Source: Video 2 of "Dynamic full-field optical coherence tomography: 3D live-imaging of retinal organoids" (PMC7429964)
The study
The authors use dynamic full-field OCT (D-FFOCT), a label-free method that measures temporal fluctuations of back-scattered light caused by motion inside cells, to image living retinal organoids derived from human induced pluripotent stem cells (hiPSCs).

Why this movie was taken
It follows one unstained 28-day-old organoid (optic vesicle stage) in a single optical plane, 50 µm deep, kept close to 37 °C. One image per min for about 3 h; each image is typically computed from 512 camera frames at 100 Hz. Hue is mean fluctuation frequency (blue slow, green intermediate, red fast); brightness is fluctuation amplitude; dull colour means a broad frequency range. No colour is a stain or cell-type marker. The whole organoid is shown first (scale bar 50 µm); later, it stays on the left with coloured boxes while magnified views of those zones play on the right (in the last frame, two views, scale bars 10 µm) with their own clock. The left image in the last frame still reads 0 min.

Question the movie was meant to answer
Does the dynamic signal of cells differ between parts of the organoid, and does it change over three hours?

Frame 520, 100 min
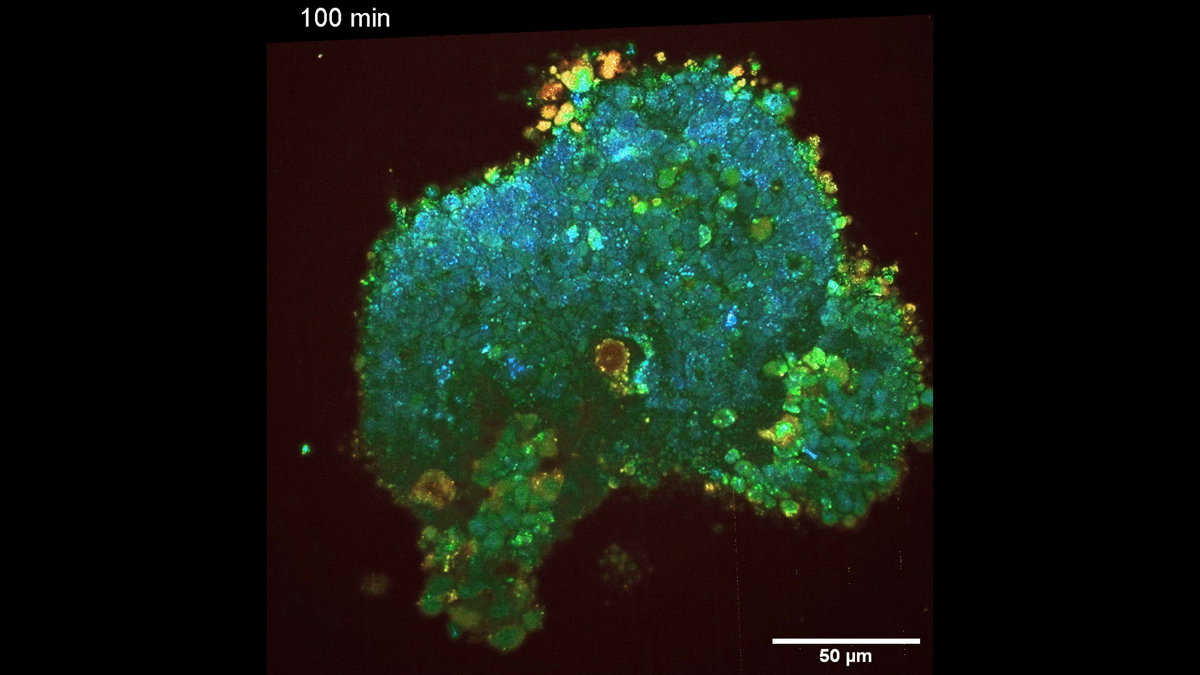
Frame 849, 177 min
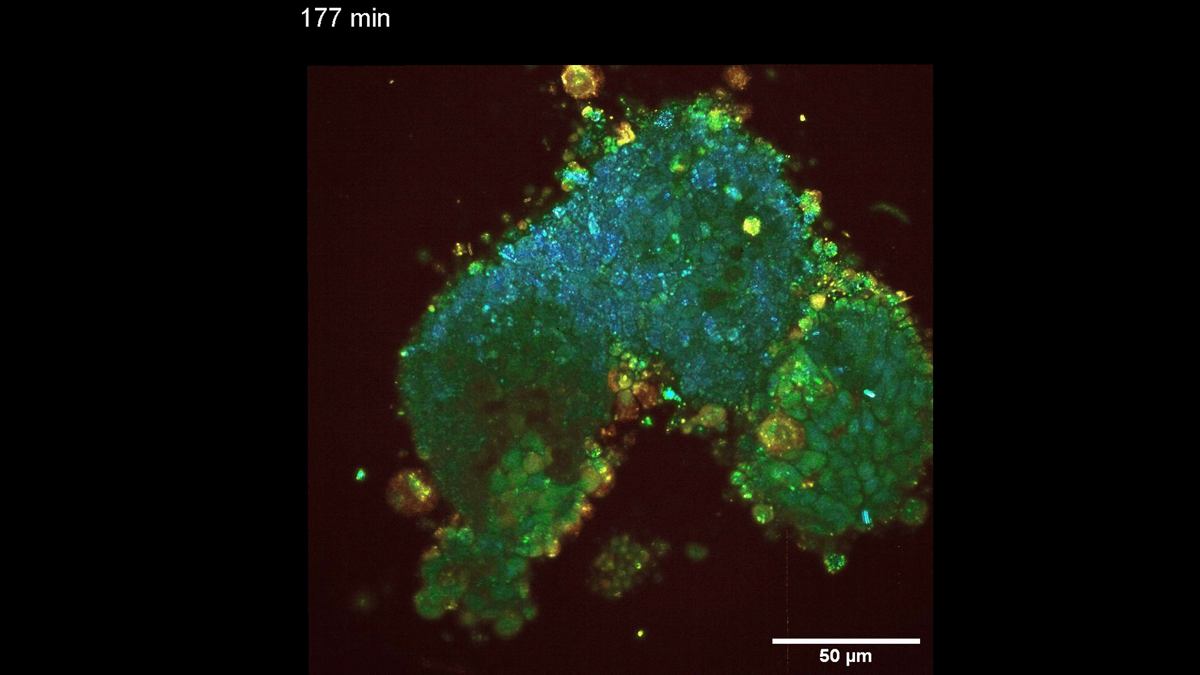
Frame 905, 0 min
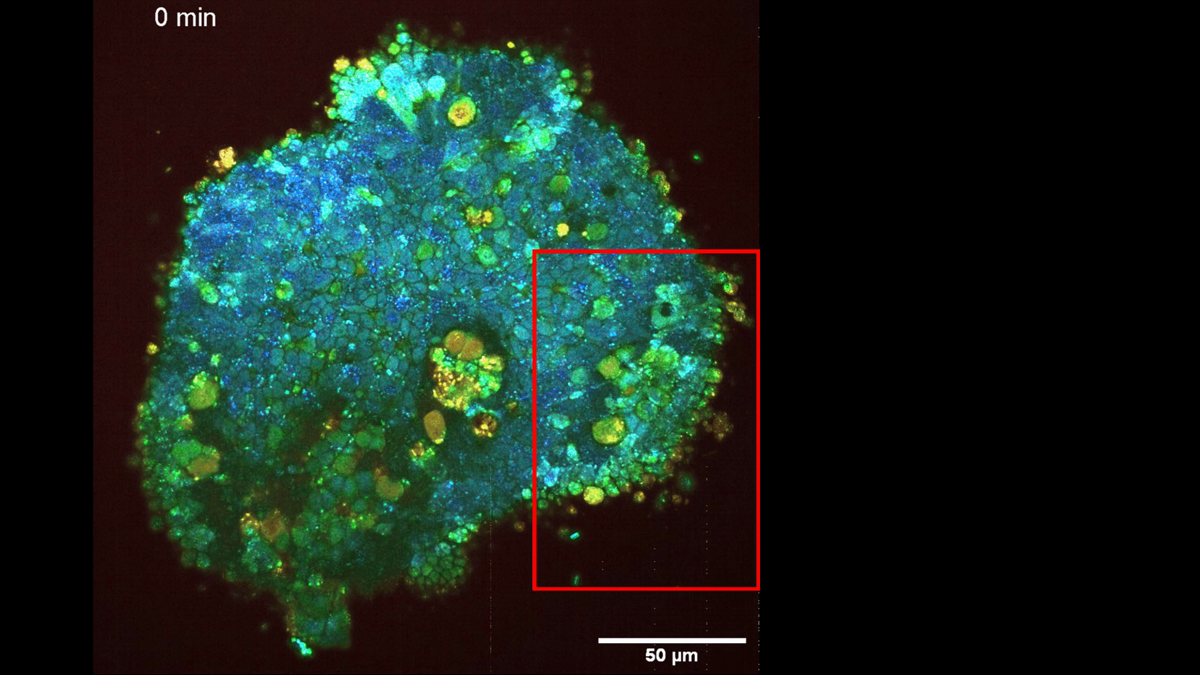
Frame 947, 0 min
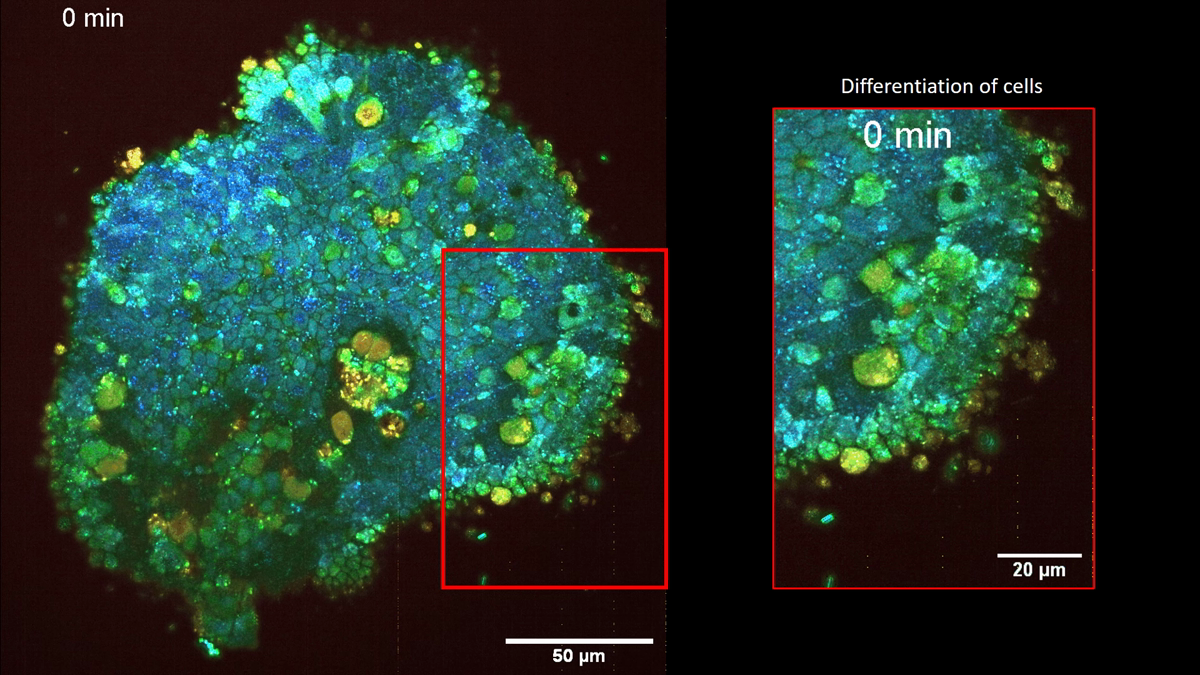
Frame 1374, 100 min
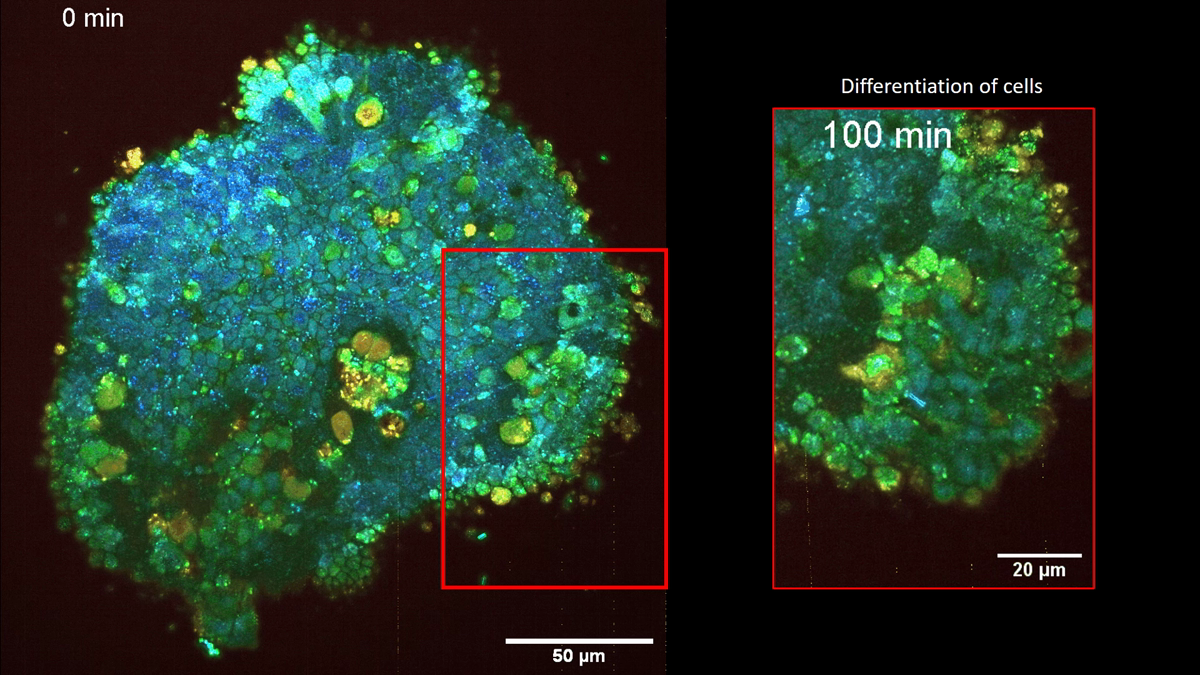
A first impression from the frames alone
A recurring class of large, round, fast cells with peripheral or scattered bright grains, different from the cells that condense. Seen: bodies about 12 µm across, larger than the packed cells of about 7 µm, appear in the pocket (ringed by 39-107 min), at the lower-left margin (about 54-177 min), in the right lobe (about 150-177 min) and above the top edge (about 146-177 min). Several show a smooth fast interior with grains at the rim, and some persist for an hour or more. Other fast cells instead shrink into compact granular bodies and disappear. Inference: there may be two end-states, condensing apoptosis and a swelling state (oncosis, secondary necrosis, a vacuolated cell), or the large cells may be non-professional phagocytes or cell-in-cell structures. The notes treat these sites separately.

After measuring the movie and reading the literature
Large, restless round cells recur in retinal organoids
Seven unusually large round bodies with moving grains were followed in two young human retinal organoids, but only three had the reported smooth fast interior with a grainy rim, and slow shifts in the imaged level leave open whether any of them swelled, condensed or engulfed a neighbour.

What would decide this question is missing: none of these cells was stained or imaged in repeated volumes. What can be said is narrower than the first reader's proposal.

Large round bodies with restless grains are real. I followed seven, five in the D28 organoid and two in D29, all visible for about 50 minutes or more, across images with no splices. The D42 organoid shows none at overview scale. But only three of the seven have a fast, smooth interior with a grainy rim: two in the central pocket and, briefly, one shed at the top edge. The others have a dark inclusion (lower left), a bright core in a shell (right lobe), central grains (D29 orange) or a slow dark centre (D29 green). They are not one structural class.

The contrast with condensing cells is also uncertain. The authors' white-box 'death' cell, about 7 µm, is smooth for two hours, shifts to faster fluctuation and ends as a bright 5 µm body. By eye, one ringed pocket body becomes a grain mass and one oval cell turns granular and shrinks. Three cells thus suggest successive stages, but only one is among the seven large bodies. The other six were not seen to condense, and the top-edge body gained its rim after its bright core.

Depth weakens even those three. Video 1 is a depth stack of this organoid. Against it the right lobe moves from 41 to 47 µm in 70 minutes, while the white-box region best matches 36-38 µm early and 28 µm at 167 minutes, just as that cell condenses. Going deeper in the stack turns a smooth oval cell granular and small. The Methods admit drift of about 5 µm/h and a moving lock target. The upper pocket body shrinks from 12.4 µm to nothing in about five minutes, as a sphere leaving the plane would.

Swelling is not established: the upper pocket and top bodies do not grow, and D29's gain of about 2 µm reverses. Right-lobe growth from 10 to 14 µm is the best case, at unknown late depth. No entry of one cell into another was seen. Completed rupture is unlikely only by analogy: both dye-positive dead cells in Fig. 3 are dark.

Fig. 2d pictures these bodies, and the text calls the pocket cells possibly apoptotic. A later paper calls speckled yellow organoid cells dying. What remains new is modest: sizes, persistence and varied structure of seven bodies. Cause and fate are untested.

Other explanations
1. Change of section level explains most size and texture changes (about 30%). For: right tile matches stack z 41 at 0 min, 46-47 µm at 60-70 min (r 0.69 falling to 0.33, background 0.20); mid-right tile goes the other way late (36-38 to 28 µm), upper-left matches drift shallower (38 to about 15-19, weak), as if the organoid tilts or rolls; the paper states about 5 µm/h drift, 1.7 µm axial resolution, and re-targets its plane lock to new images; the pocket body's loss in about 5 min looks like a sphere's cap leaving the plane. Against: upper pocket body holds 12.0-12.4 µm for 30 min; D29 bodies stay large for about 3 h; right-lobe body ends by z 50 in the stack yet is 11-14 µm later; a 7 µm cell should vanish, not persist, if the level truly moved 10 µm. Late depth unresolved.
2. Engulfment or cell-in-cell (about 13%). For: bright core inside a shell in 2 of 7 (right lobe, top edge). Against: 0 of 7 entry events seen; no membrane resolved.
3. Swelling death or vacuolation (about 12%). For: right lobe 10 to 14 µm; D29 orange 17.5 to 19.7. Against: D29 returns to 17.5; upper pocket and top bodies do not grow; 0 ruptures seen; right-lobe growth could be level or a second body.
4. Display artefact: unlikely, as bodies persist over many separately computed images in two organoids.

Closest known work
PMC10539404 (opened, death passages), the nearest besides the source: D-FFOCT of hiPSC retinal organoids; 'distinctive speckled and saturated yellow cells' in the innermost part called dying cells; TUNEL counts at d28-42. Same: fast, speckled cells read as dying. Differs: passages read give no size, ring or per-cell time course.
PMC7429964 (source, opened): same bodies pictured, called very active, possibly apoptotic.
Left as new: only the measured sizes, persistence and varied structure of 7 large bodies in 2 organoids.
Not opened, abstracts or openings only: PMC12384366 (FF-OCT of HeLa apoptosis versus necrosis), PMC6994697 (quantitative phase, apoptosis versus lytic death), PMC6695441 (non-professional phagocytosis in normal cells), PMC12324330 (ganglion-cell death in retinal organoids).

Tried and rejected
Whole-frame matching to the stack: best level 39 µm at 0 min, 37 at 77, 34 at 100 min, ambiguous later. First tile matching was pinned at the search limit and discarded. Wider repeat: right tile trusted for 0-70 min; mid-right at 148-167 min suggestive and counted against the condensation sequence; upper-left weak; matches to z100 (pocket), z78 (right) and z2 (mid-right) sit at implausible offsets and were ignored. Lower-left and centre tiles gave no usable depth. One script returned nothing. The fit of the small granular pocket cell (5-7 µm) follows single grains and is not used. The red-box 'death' cell was only viewed, not measured or counted. Colours are R/G from compressed video, not frequency. The stack's time relative to the movie is unknown. Literature searches gave no direct match.

